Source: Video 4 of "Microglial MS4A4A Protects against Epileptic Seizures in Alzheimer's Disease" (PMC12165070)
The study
The authors delete Ms4a4a, an Alzheimer's-associated membrane protein gene, in mice and examine seizures and microglial function, including phagocytosis, metabolism and calcium signalling.

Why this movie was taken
It belongs to a set (Videos 3 to 5) comparing calcium in cultured primary mouse microglia, wild type (WT, left) and Ms4a4a knockout (KO, right). Cells are loaded with the calcium indicator Rhod-2 (red, brighter when calcium rises). In these experiments a baseline is recorded and a stimulus is then added during imaging: 6 µm beads or amyloid-β 1-42 labelled with HiLyte Fluor 488. Which stimulus this file shows, or whether it is an unstimulated control, is not stated; only red is visible in the first and last frames. The time of any addition is not given. The printed clock runs from 0 to 2.031 min over 89 frames, about 1.4 s apart. A scale bar is drawn at lower right in the KO panel; its length is not stated.

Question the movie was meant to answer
How does the Rhod-2 signal behave over time in WT and in KO microglia, and do the two differ?

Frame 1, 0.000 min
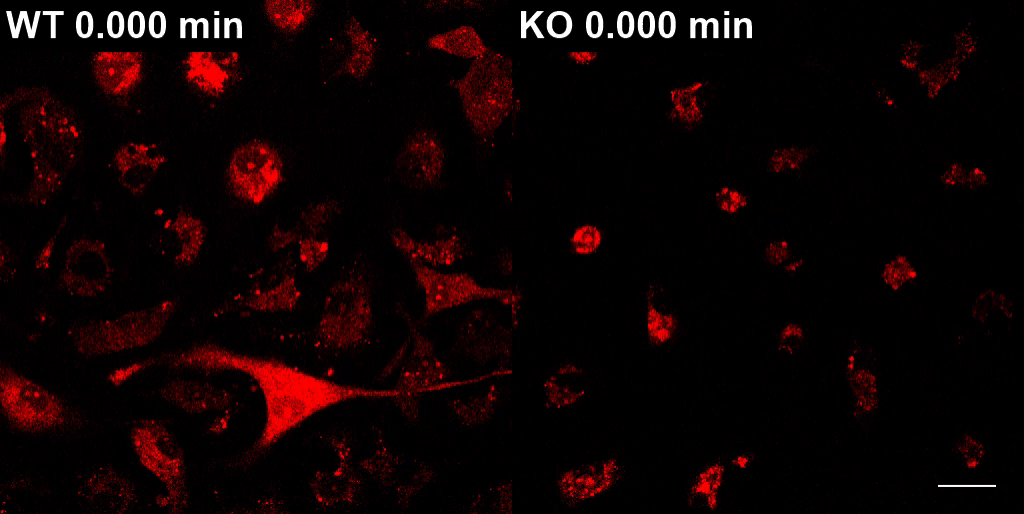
These are cultured microglia, the brain's resident phagocytes, which hold resting cytosolic calcium low by pumping it out of the cell and into the ER. In microglia generally, receptor engagement can release ER calcium through IP3 and open plasma-membrane channels, and the rise helps steer the cytoskeleton, engulfment and metabolism. MS4A4A is a four-pass membrane protein, thought from work on related family members and macrophages to organise receptor signalling, so its loss could plausibly alter calcium entry or release. The movie asks whether Rhod-2 signal behaves differently over two minutes without it.

At the start, WT microglia are mostly broad and spread, with signal through the cytoplasm plus bright puncta; a few are far brighter, including one elongated cell filled into its long processes. This heterogeneity may reflect differing calcium or uneven loading. KO cells look smaller, sparser and more compact, with signal mostly in granular clusters and little diffuse cytoplasmic signal. Rhod-2 is cationic and often collects in mitochondria, so the granules are probably mitochondrial or other compartmentalised dye. Because Rhod-2 is non-ratiometric, dye loading and cell thickness also set brightness; this frame cannot establish lower resting calcium in KO cells, and nothing in it reveals whether a stimulus is present. Each cell's change from its own baseline will be more informative.

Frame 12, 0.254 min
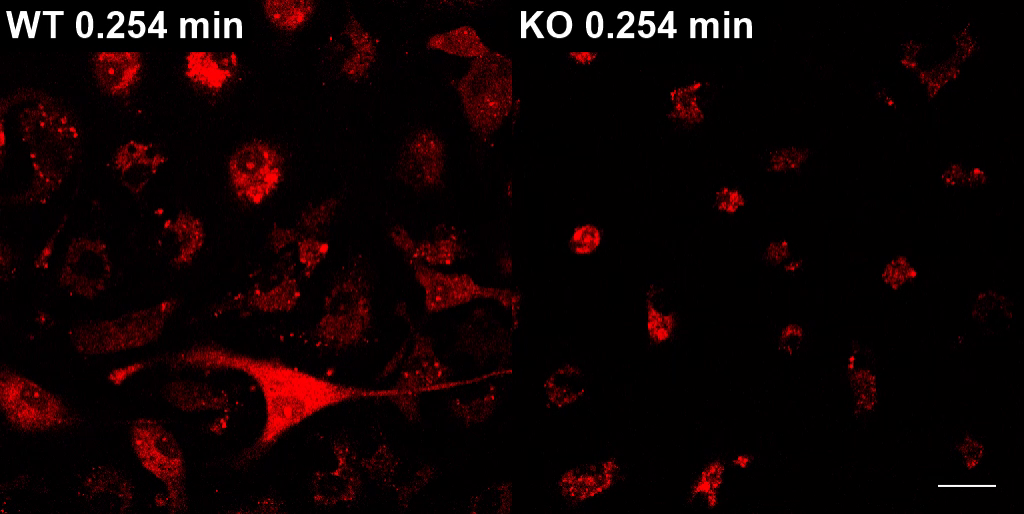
One thin WT process probably makes a brief local calcium rise, while both cultures otherwise hold a steady calcium state over these first 15 seconds. The spindle-shaped process just above the long arm of the very bright WT cell brightens by about 60% from 0.185 to 0.231 min and is back near its starting level by 0.254 min. Calcium entry or ER release into so small a volume, followed by pumping, could do this; brief movement through the focal plane would look similar. No WT or KO cell shows a whole-cell rise or wave, so release and entry are probably balanced by pumping elsewhere.

The very bright elongated WT cell stays equally bright into its processes, which argues against catching it during a short spike. Heavier dye loading or sustained high calcium remains possible, and its near-saturated signal could hide a further rise. The granules largely keep their places, as expected for dye held in organelles. In one round WT cell, a bright spot lies inside the dimmer nucleus, probably a nucleolus, where Rhod-2 is known to accumulate, so not every bright spot marks high calcium.

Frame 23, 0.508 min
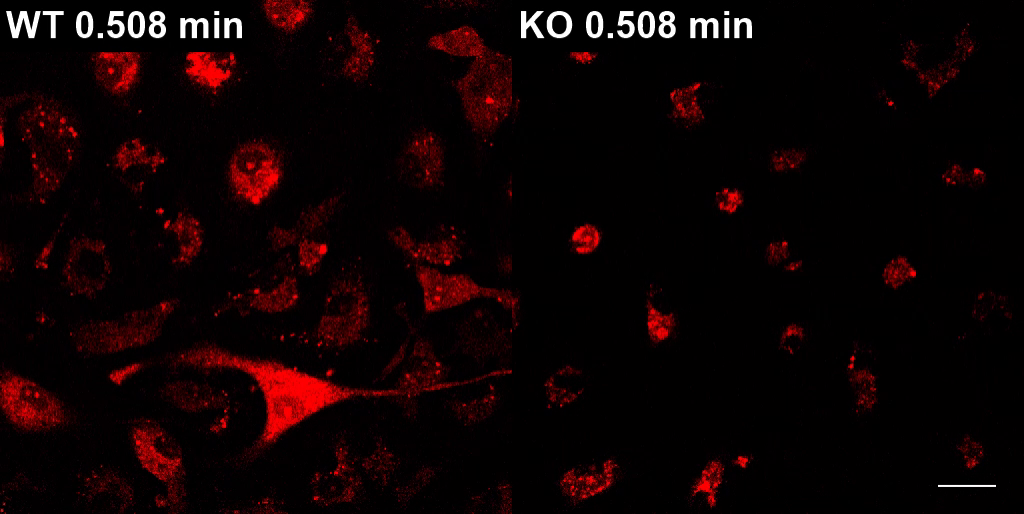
The thin WT process probably undergoes a second, larger local calcium rise, while the rest of both cultures stay near baseline. It brightens along its length by 0.300 min, roughly doubles at 0.323 to 0.346 min, and is close to its resting level again by 0.415 min. Several consecutive frames follow this course and neighbouring cells do not share it, so it is more than flicker. Coming some 8 seconds after its first, smaller rise, it suggests repeated calcium entry or ER release followed by pumping, and a thin process has little volume to fill. The process moving briefly through the focal plane twice would look similar.

No wave spreads into adjacent cells, and no KO cell shows a comparable transient. With a single active WT process, and fewer visible processes in KO, that is not yet a genotype difference. Granules mostly hold position, consistent with compartmentalised dye. Nothing shows whether a stimulus has arrived.

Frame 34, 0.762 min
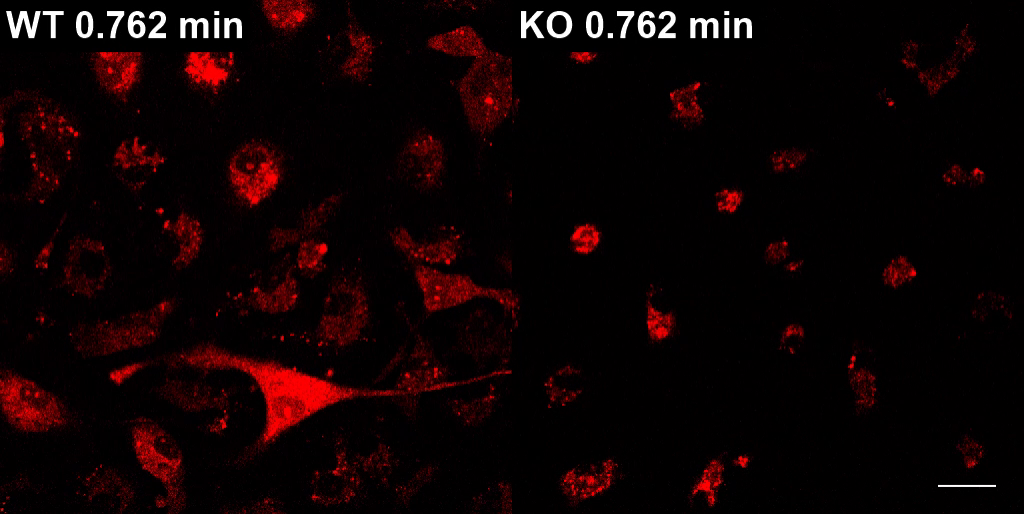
Both cultures return to, or stay in, a steady calcium state. Over these 15 seconds no WT or KO cell shows a rise that lasts beyond frame-to-frame flicker, and nothing spreads between neighbours. The thin WT process that brightened twice earlier stays faint, so its pair of rises did not continue as a regular oscillation or recruit the culture.

The very bright WT cell has now held its signal for about 45 seconds, with a dimmer nucleus and a bright spot inside it, probably a nucleolus. That makes heavy dye loading or chronically raised calcium more likely than a transient. Several cells of both genotypes may look marginally dimmer, but the difference is within flicker and could be slight bleaching. KO granules keep their pattern, which again fits organelle-held dye. So far the genotypes differ in starting signal and cell shape, not in visible calcium dynamics.

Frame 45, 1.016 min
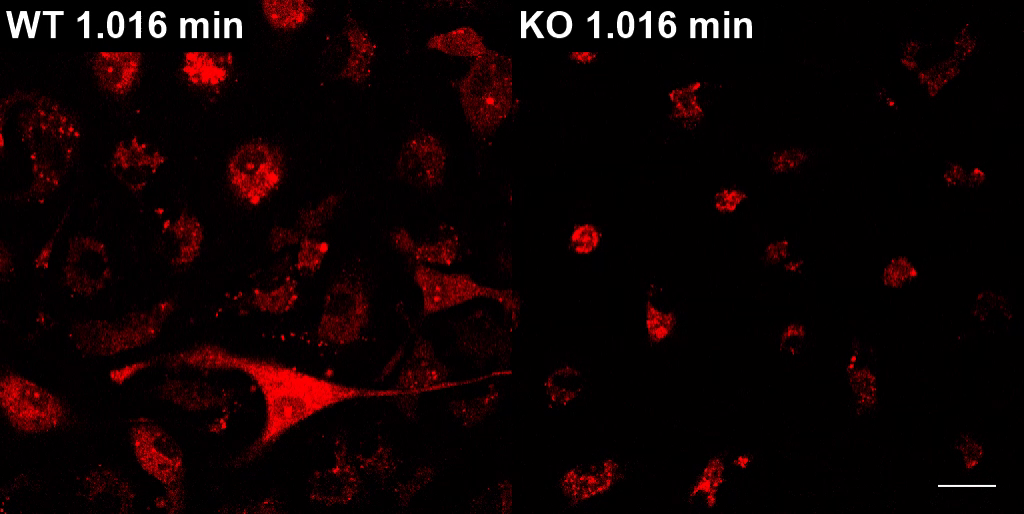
Both genotypes still hold a steady calcium state, with entry and release apparently balanced by clearance. No WT or KO cell shows a whole-cell rise, and no wave passes between neighbours. The thin WT process that brightened earlier is a little clearer at about 0.85 min, but for only one or two frames, so this cannot be told from flicker and is not good evidence of another local rise.

Diffuse signal in several spread WT cells, and in some dim KO cells, looks slightly weaker than at 0.762 min. A small loss shared by unconnected cells of both genotypes fits bleaching or dye leakage better than coordinated calcium removal, although the change is near the noise. Granules and nucleolus-like spots keep their places, as expected of compartmentalised dye. At the one-minute mark, the cultures differ in starting brightness and shape but not clearly in calcium dynamics, and no response identifies a stimulus.

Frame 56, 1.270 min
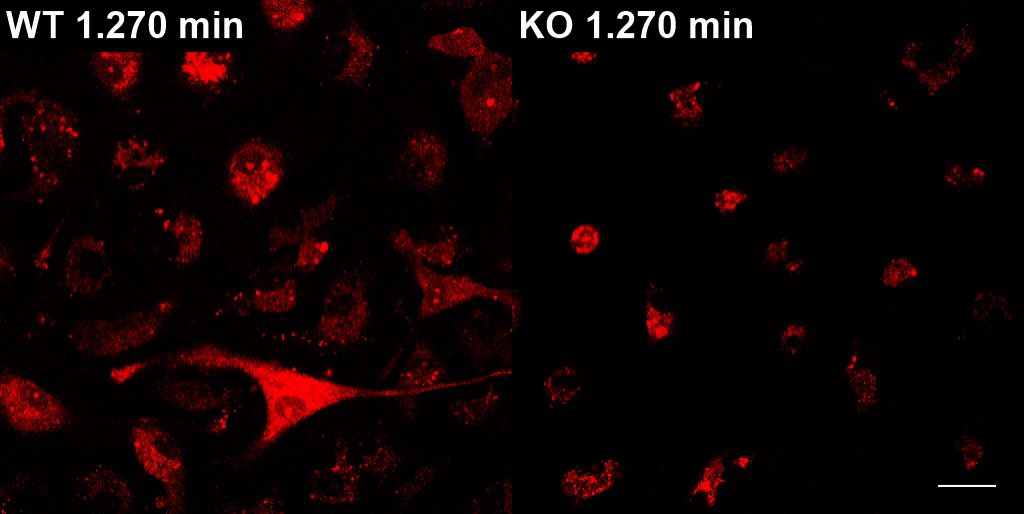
Both cultures stay in a steady calcium state, with no whole-cell rise or wave in either genotype. The thin WT process above the long arm of the very bright cell only holds its faint level until about 1.11 min and then dims to below its starting brightness by 1.270 min. No distinct rise precedes that fade, so it looks less like the end of a calcium event than a slow loss of dye signal or drift out of focus. Its clear activity therefore remains the pair of rises in the first 25 seconds.

No other WT cell and no KO cell shows a matching rise and fall, and nothing spreads to neighbours. Diffuse signal continues to weaken slightly: field signal in each genotype has slipped by about 5 to 6% since the start, while granules largely keep their places. That still suggests bleaching or dye loss rather than coordinated calcium clearance. No culture-wide response has appeared.

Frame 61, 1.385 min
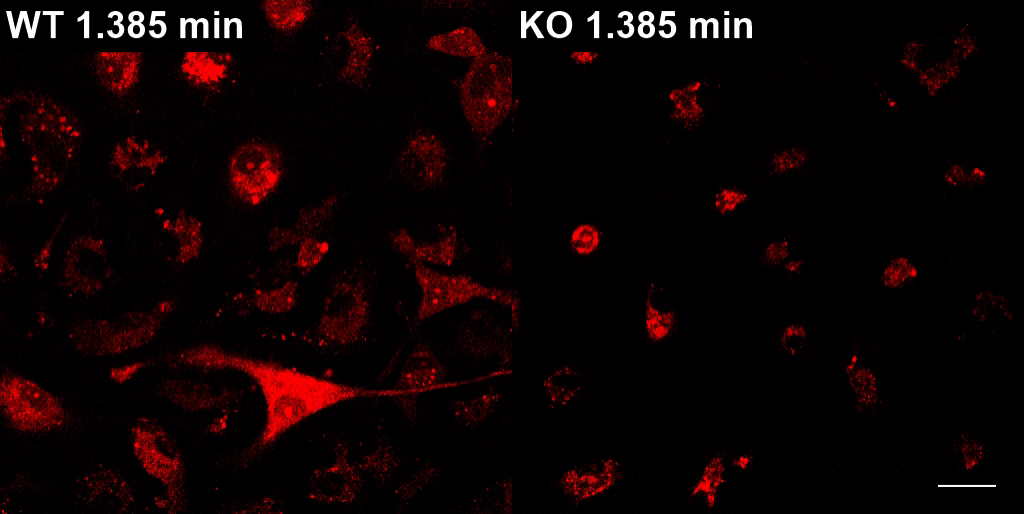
Both cultures stay in a steady calcium state: no WT or KO cell shows a whole-cell rise or passes a wave to its neighbours, so nothing marks the arrival of a stimulus. The very bright WT cell keeps its strong cell-body signal. The narrow neck of its shorter arm looks slightly weaker, but it varied as much earlier and has been fading slowly with other thin parts, so no calcium fall confined to the neck needs to be proposed. This neck is far from saturation and will report a change that the body could hide.

The thin WT process beside this cell's long arm sinks to its faintest so far, with no new rise, as slow dye loss or focus drift would produce. In one compact KO cell the upper part looks slightly hollower while its lower granules stay bright, which fits small shape or organelle movements better than a calcium transient. The genotypes still do not differ visibly in calcium dynamics.

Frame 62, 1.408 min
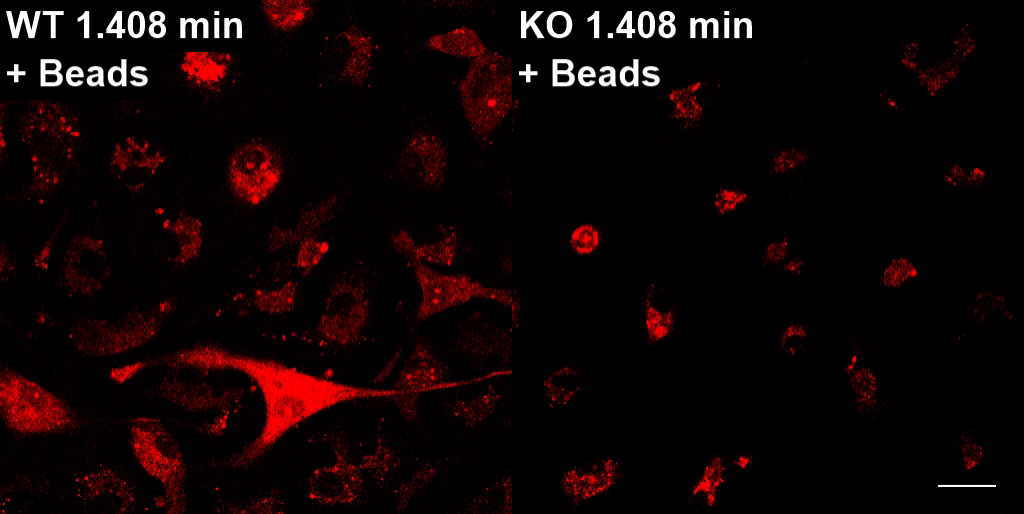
Signal rises abruptly in many WT cells as the bead label appears, whereas KO cells do not change. A confocal image is built line by line, and the WT cells scanned early in this frame are still at baseline while those scanned later, including the very bright cell and its neighbours, are already about 20 to 50% brighter. The onset therefore falls within this single 1.4 s scan and reaches these unconnected cells almost together, unlike the earlier rises confined to one process. The bright cell's neck and the faint thin process both brighten, and its nucleus stands out less.

A sudden cytosolic calcium rise would do this, through channels opening or ER release. Beads cannot be touching every cell at once: 6 µm polystyrene sinks only about a micrometre per second. A signal carried by the addition itself, such as fluid shear or released ATP, is a more likely trigger, and a focal jump may contribute. KO cells keep their brightness and granule pattern; everything before 1.408 min was pre-addition baseline.

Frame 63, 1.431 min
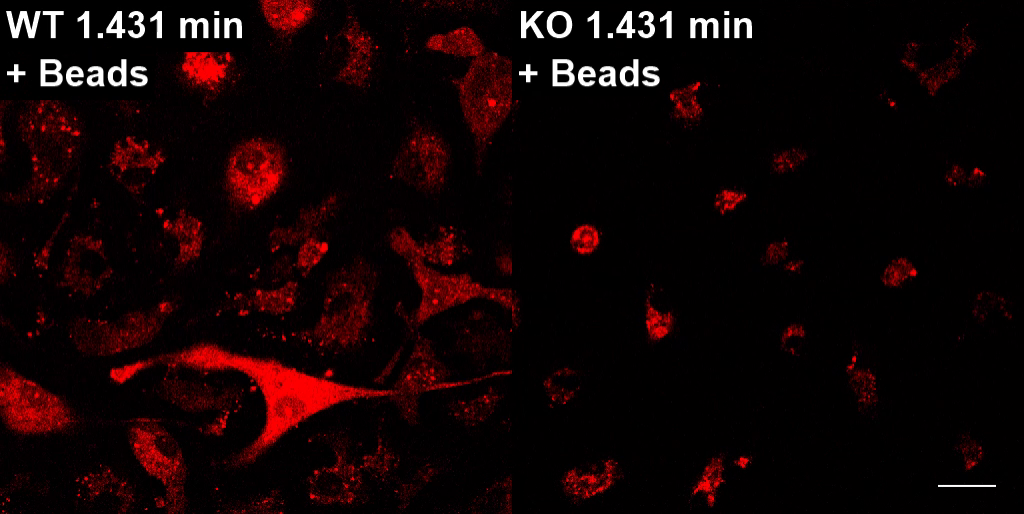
The signal rise now spans the WT culture, including the cells that were still quiet in the previous scan, and the typical WT cell stands about 36% above its pre-bead level. Cells across the culture share the timing without a travelling front, so a common trigger reaching all of them fits better than cell-to-cell spread. The round cell gains diffuse signal in its cytoplasm, rim and nucleus, and even the dim cell beneath the bright cell's shorter arm rises by about a third. The bright cell's neck more than doubles, revealing a rise that its near-saturated body largely hides.

Granules stay sharp and in place while the signal between them climbs, which favours raised cytosolic and nuclear calcium over simple defocus. Flat margins and thin processes gain most, however; microglia could not spread this far in one frame, so a small focal shift probably adds to the change. KO cells remain at their pre-bead brightness, a clear difference between these two recordings, although each panel was probably a separate dish and addition.

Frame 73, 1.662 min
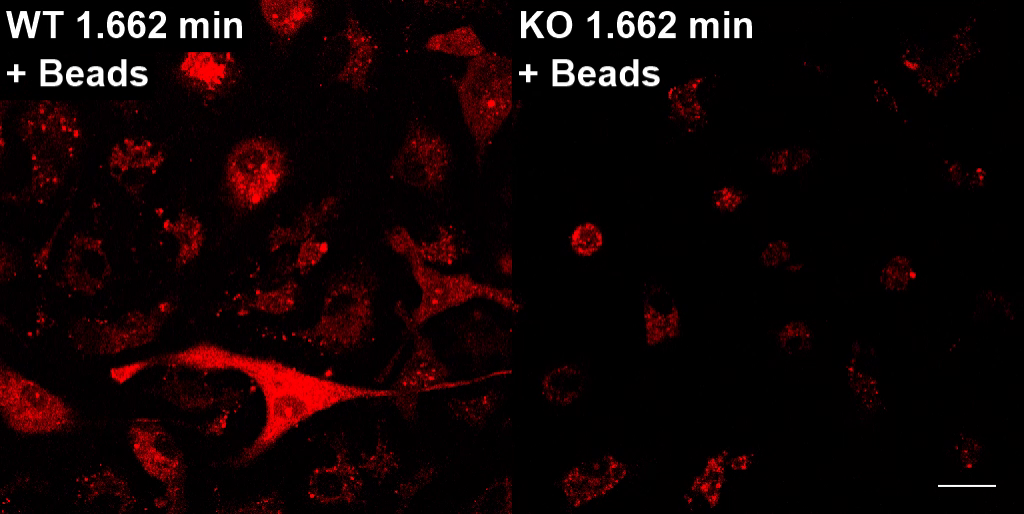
WT microglia mount a culture-wide signal transient and are already clearing it. The typical WT cell peaks about 50% above baseline at 1.454 to 1.500 min, nearly all cells take part, and by 1.662 min roughly half of the rise has gone. Diffuse signal climbs by about 60% while sharp granules gain much less and hold their places, so the change is probably largely cytosolic calcium, brought down by pumping into the ER and out of the cell. Some of the brightening of rims and thin processes may still be focal shift.

KO cells show no equivalent response. About half brighten by some 15 to 40% around 1.48 to 1.52 min, but others dim at once, and by 1.662 min the typical KO cell is about a quarter below baseline. Their granules also rearrange: the compact cell broadens around a nucleus-like hollow and the round cell becomes evenly granular. This fits a changed optical slice, or rounding, better than calcium clearance, and could mask a small KO rise. Few beads can have settled, so the WT transient is tied to the addition rather than to engulfment.

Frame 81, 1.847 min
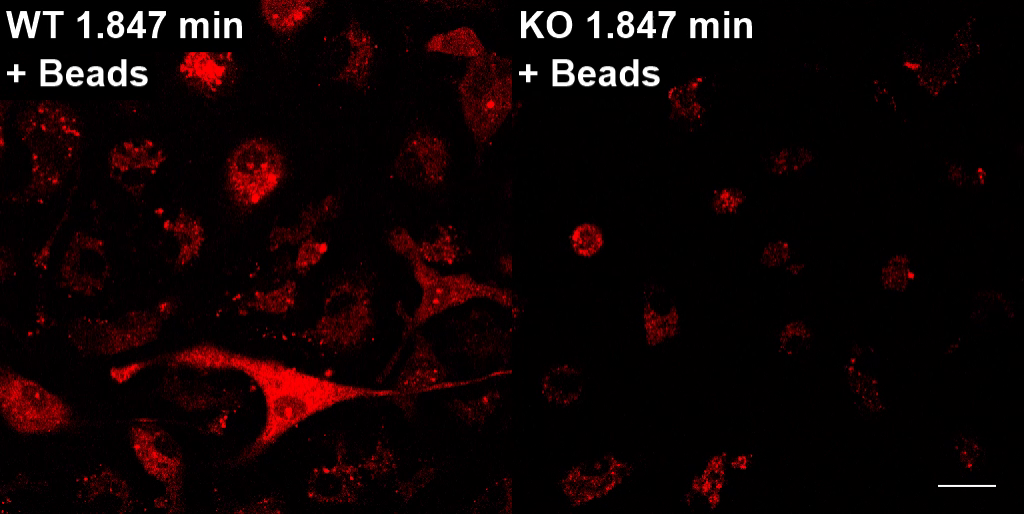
WT microglia continue to clear their signal transient: field signal is now only about 10% above the pre-bead level, some 26 seconds after addition. A smooth decline shared by cells, without a second rise, is what pumping calcium into the ER and out of the cell would give once entry or release stops. The round WT cell's nucleus stands out again as diffuse signal leaves it, and the bright cell's neck has dropped well below its peak but remains raised. The dim cell beneath the shorter arm has gone below its pre-bead level, so bleaching, dye loss or focus drift also contributes.

KO cells no longer change much. Most stay about a quarter below their own baseline with the granule pattern they took on after addition, as a lasting change in optical slice would leave them. No KO transient like the WT one appears. Contact with beads may still be rare, since at about a micrometre per second a bead has sunk only some 26 µm, and no bead is visible on a cell.

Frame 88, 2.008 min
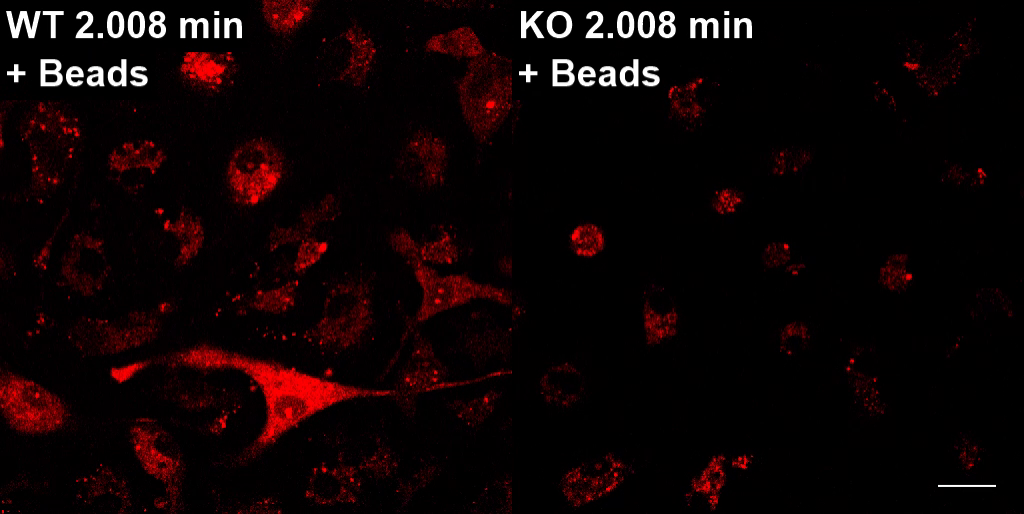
WT microglia complete the recovery from their transient: by about 1.89 min the typical cell is back at its pre-bead signal, and it stays there to 2.008 min. The whole excursion has lasted close to 30 seconds, a time course expected of a calcium rise that pumps then clear. The round cell's nucleus is distinct, as before the beads, and the thin process has faded without a further rise. The bright cell's neck is still somewhat brighter than before, which may be lasting calcium there or a small remaining focal change.

KO cells stay roughly a quarter below their pre-bead level without a rise or wave. Some of their granules shift slightly, and the round cell loses part of its darker centre, which organelle movement or focus drift explains better than calcium release.

The two recordings thus differ in their response to bead addition: a broad rise and fall in WT, none comparable in KO. With no visible bead contact, this cannot be assigned to engulfment, and one field per genotype does not show that losing Ms4a4a caused it.

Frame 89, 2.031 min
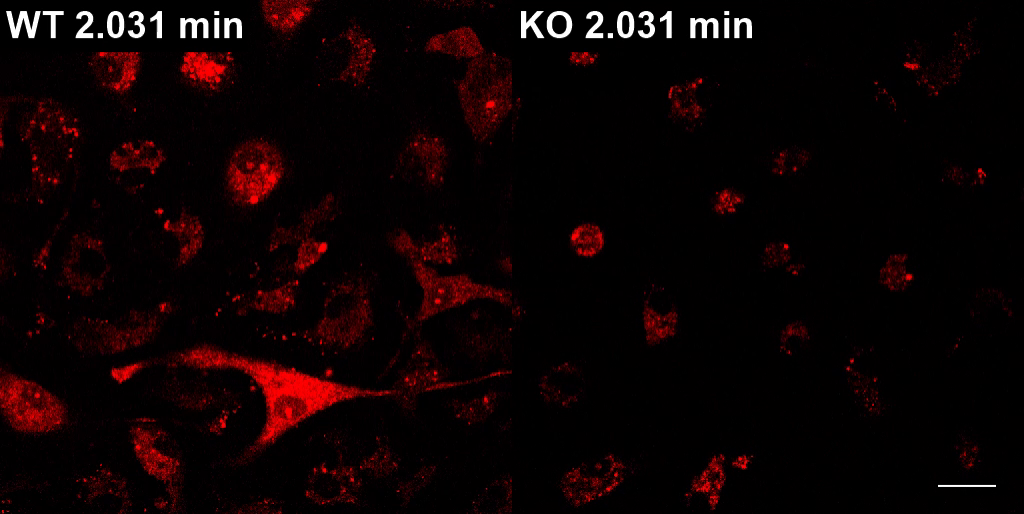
Both cultures finish in a steady calcium state: over this last 1.4 s no WT or KO cell rises and no wave appears. WT cells remain at their pre-bead signal after the transient, and KO cells at their lowered level. The very bright WT cell and the round WT cell are unchanged, and the slightly altered granules in the round KO cell and dimmer spots in a few small KO cells are within flicker.

The loss of the bead label does not mean the beads have gone. It only uncovers one WT cell and part of a small KO cell; both show ordinary granular signal, but whether they responded while covered cannot be known.

Only about 37 seconds of post-bead time were recorded, probably too little for many beads to settle and be engulfed. The WT transient therefore probably reports sensing of the addition more than phagocytosis, and later bead-contact signals in either genotype are untested. The starting WT–KO brightness difference remains open to loading effects.

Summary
Microglia keep resting cytosolic calcium low by pumping it out or into the ER. In other work, particle binding to macrophage receptors raises cytosolic calcium from stores and by influx (PMC3994969). MS4A4A may organise such receptors.

From 0 to 1.385 min both genotypes stayed near a steady state, with about 5 to 7% slow dimming. The clear exception was one thin WT process, which brightened at 0.185–0.231 min and more strongly at 0.300–0.392 min.

Beads were marked from 1.408 min. WT signal began to rise within that scan, reached nearly all cells by 1.431 min, peaked about 50% above baseline at 1.454–1.500 min, was half gone by about 1.66 min and was back to baseline by about 1.89 min. KO cells were unchanged at 1.408–1.431 min; then about half brightened briefly while others dimmed, and the typical cell settled about a quarter below baseline with an altered granule pattern.

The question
Yes, the two recordings differ. Before beads both are nearly flat (0.000, 0.762, 1.385 min). After addition WT shows a culture-wide transient (1.431, 1.477 min) that decays (1.662, 1.847, 2.008 min), while KO shows no comparable rise and ends dimmer. WT also starts brighter, broader and more diffusely labelled, but loading and thickness prevent ranking resting calcium.

In WT, diffuse signal rose about 60% while granules stayed sharp and in place, so calcium is the likelier main cause, with some focal shift. In KO, granules were lost from their places, so the plane or cell shape probably changed and could hide a weak rise. In the companion videos, amyloid-β also raised WT more than KO at first (about twofold against 1.4-fold), whereas PBS produced only about 15% in either. These are single fields, so a genotype cause needs replicate dishes.

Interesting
First, unconnected WT cells begin to rise within about one 1.4 s scan (1.408–1.431 min), far faster than 6 µm beads could settle on them all. Fluid shear, ATP or another soluble cue is probable, with a focal jump as the rival explanation. Confidence that the signal rose is high; that it is mainly calcium, moderate. Test with bead-free supernatant, matched injections, apyrase and a calcium-insensitive reference dye.

Second, KO cells do not share this transient and look rearranged from about 1.48 to 2.031 min. Ms4a4a loss may weaken receptor or channel coupling, or focus may mask the response. Confidence in a biological cause is low to moderate. Test with focus-locked z-stacks, a ratiometric indicator and re-expression across blinded cultures.

Third, one WT process brightened twice without its neighbours (0.185–0.231 and 0.300–0.392 min), well before beads. It could be a local calcium microdomain; in other work such domains depend on STIM1-mediated entry and support microglial motility (PMC5331284). Confidence is low to moderate because focus drift could mimic it. Test with fast volumetric imaging of GCaMP plus a volume marker, with and without external calcium.

